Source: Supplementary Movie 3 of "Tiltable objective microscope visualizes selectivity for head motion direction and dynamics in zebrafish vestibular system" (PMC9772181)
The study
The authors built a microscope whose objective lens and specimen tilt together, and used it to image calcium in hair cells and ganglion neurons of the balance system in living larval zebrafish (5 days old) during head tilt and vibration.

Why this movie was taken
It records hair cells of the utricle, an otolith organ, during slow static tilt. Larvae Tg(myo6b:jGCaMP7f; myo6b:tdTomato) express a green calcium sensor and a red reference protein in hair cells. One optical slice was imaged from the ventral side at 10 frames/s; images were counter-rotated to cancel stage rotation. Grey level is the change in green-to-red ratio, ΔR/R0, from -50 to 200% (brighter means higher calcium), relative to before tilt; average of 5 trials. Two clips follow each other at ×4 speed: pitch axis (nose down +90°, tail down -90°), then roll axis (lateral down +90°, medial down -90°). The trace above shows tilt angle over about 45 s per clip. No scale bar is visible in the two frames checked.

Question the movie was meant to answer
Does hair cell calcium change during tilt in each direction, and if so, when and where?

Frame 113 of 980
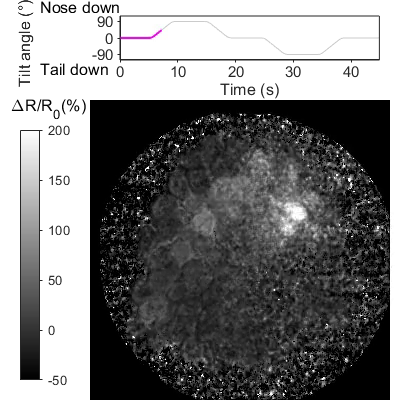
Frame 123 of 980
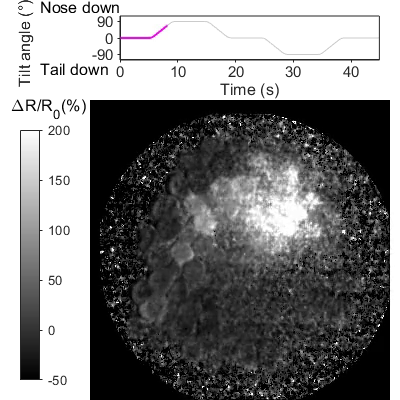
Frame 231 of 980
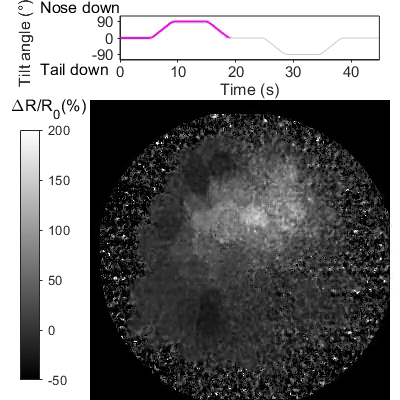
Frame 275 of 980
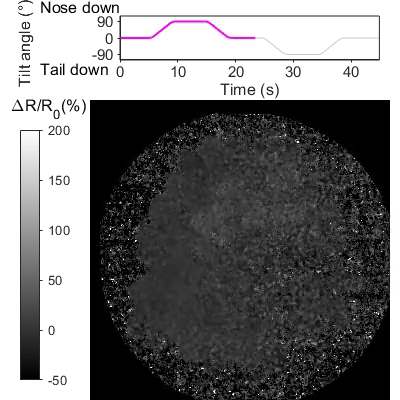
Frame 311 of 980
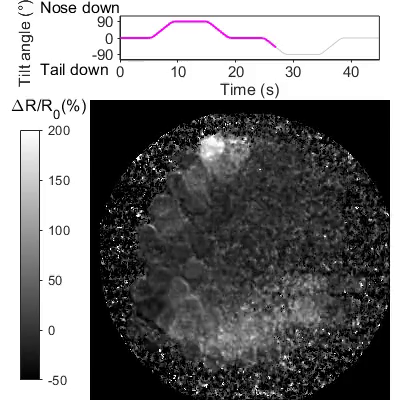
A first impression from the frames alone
One cell seems to gain calcium for both nose-down and tail-down tilt. Seen: the unit at this position is roughly 60-70% above baseline in the nose-down hold (148-201) and roughly 45-60% in the tail-down ramp and hold (309-389). By eye it also rises in lateral-down (625-713) and goes dark in medial-down (845-901). My summary said opposite directions excite non-overlapping areas, so this is an exception. Established: a bundle sheared along one axis should change sign for opposite tilts. Inference: if this patch of macula is slightly rolled at rest, gravity would hold a laterally facing bundle partly closed while level. Pitching 90° either way removes that bias, so the cell would rise both times and still fall in medial-down. Loss of otolith weight pressing on the macula, or rectification, could do the same. Rims show some displacement, but the interior rises too, and a round outline remains in frame 416 near level when rims have faded.

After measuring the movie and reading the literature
A balance cell responds to opposite pitch tilts
In one fish larva's gravity organ, one of eight sampled sideways-tuned hair cells gained calcium by about a quarter whether the nose or the tail pointed down; a slight sideways pull of gravity at rest could explain it, but blur from strongly active neighbours is about as likely and was not ruled out.

First, what was not tested. No roll offset, single trials, 3D registration or hair-cell displacement control was available, so cause is untested. The one prediction I could count came out weak: medial-facing edge sites should fall in both pitch directions, and only 2 of 9 do (range 1-3 of 7-11).

A hair bundle is directional, so a cell excited by nose-down should not be excited by tail-down. Unit B, at about (195,268), reads +24% nose-down and +21% tail-down, near zero between, +105% lateral-down and -23% medial-down. Baseline noise is 1.25%, and small ROI shifts keep both values positive. It is 1 of 8 hand-placed lateral-down ROIs above 10% in both directions. On a grid of cell-sized discs, a median of 6 of 48 lateral-preferring sites do this, mostly sites with little pitch preference (5 of 8). The first reader had the sign right and the size about twice too large.

The weakness is in the nose-down half: B is dimmer than its surround there, and only the tail-down half stands out. B lies between two strongly responding zones, just where blur from both would make a false two-direction cell. Rims move, and automatic registration failed.

The reader proposed that gravity at rest pulls slightly sideways and that pitch either way removes the pull. Across sites with little pitch preference, the common pitch response follows lateral preference (rho 0.83). It drops to 0.52 (0.29-0.70) after correcting for edge distance and neighbouring signal, so position and blur explain some but perhaps not all of it. A swapped control in roll showed no such link (rho 0.26, n 12), but did show a positive common response (+15%), so such responses are not peculiar to pitch. Two rows in the paper's 360° map seem to stay on through upside-down, which suits the bias, though slow clearing could do the same and I cannot match a row to B. Onset timing gave no support.

I put bias and optical mixing at about 35% each. Motion artefact is less likely, since Kaede controls mostly stay within 10%, but those were neurons.

The source paper plots several such rows in Fig. 2d and does not comment on them in the passages read; Figs 2c and S3a subtract the two directions and hide them. Nearest paper is the source itself. What is left is a description in one utricle, of a kind that ordinary otolith mechanics allows.

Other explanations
1. Optical mixing from the nose-down zone rostral and the tail-down zone caudal of B. For: nose-down surround brighter than B; two-direction sites lie in a strip between the zones; few edge sites fall in both. Against: outlined cell in both holds, low tail-down surround, residual rho 0.52 after neighbour correction. About 35%, equal to the bias; both may contribute.
2. 3D shift or ratio artefact. For: rims move, single slice. Against: Kaede ratio changes stay mostly within about 10%, the authors' threshold; but that control was in neurons, not hair cells. About 15%.
3. Loss of otolith weight pressing on the macula: same 1-cos time course, needs no fall at the edge. The weak edge count makes it harder to dismiss. About 10%.
4. Asymmetric transduction in a bundle nearly across pitch: alone gives one positive and one near-zero response. About 5%.

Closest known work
PMC9772181 (source, opened): nearest. Same utricle; such responses are plotted in Fig. 2d inside 'monophasic' groups. Left as new: only singling out B and the link of common pitch response with roll preference, in one utricle.
PMC9420129 (opened, keyword passages): anatomical polarity of 91 hair cells in larval zebrafish; no activity, no resting bias in passages read.
PMC9355653 (opened, keyword passages): that map carried to brainstem targets; tuning inferred, not measured.
PMC5606998 (abstract only): medial and lateral optical forces on the otolith; not pitch.
Resting shear on an inclined macula is established otolith mechanics. The searches run did not return it shown per hair cell in larval zebrafish; they were few and word-based.

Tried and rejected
My first draft said that edge cells tend to fall in both pitch directions. Withdrawn: it rested on one 525-px patch at (154,284); by count it is 2 of 9 grid sites and 1 of 5 hand-placed ROIs. Edge sites going the other way: (154,296) +5/-29, (162,310) +14/-12, and rostral medial-preferring sites that simply prefer tail-down.
Onset timing: no support; B reaches 25% at 2.6 s nose-down and 1.5 s tail-down, neighbours 1.1-2.0 s.
Rim registration: failed. First correlation used a mask with black background (rho -0.04 in the lowest stratum): invalid, replaced.
Swapped control (common roll response against pitch preference at sites with little roll preference): rho 0.26, n 12, p 0.42; no link, but these sites also had a mean common roll response of +15.2%, so common-positive responses are not special to pitch and rectification or blur may supply part.
A check was a syntax error; a check also failed.
Rostral two-direction patches at (220,184), (180,215): at a zone border, probably mixing.

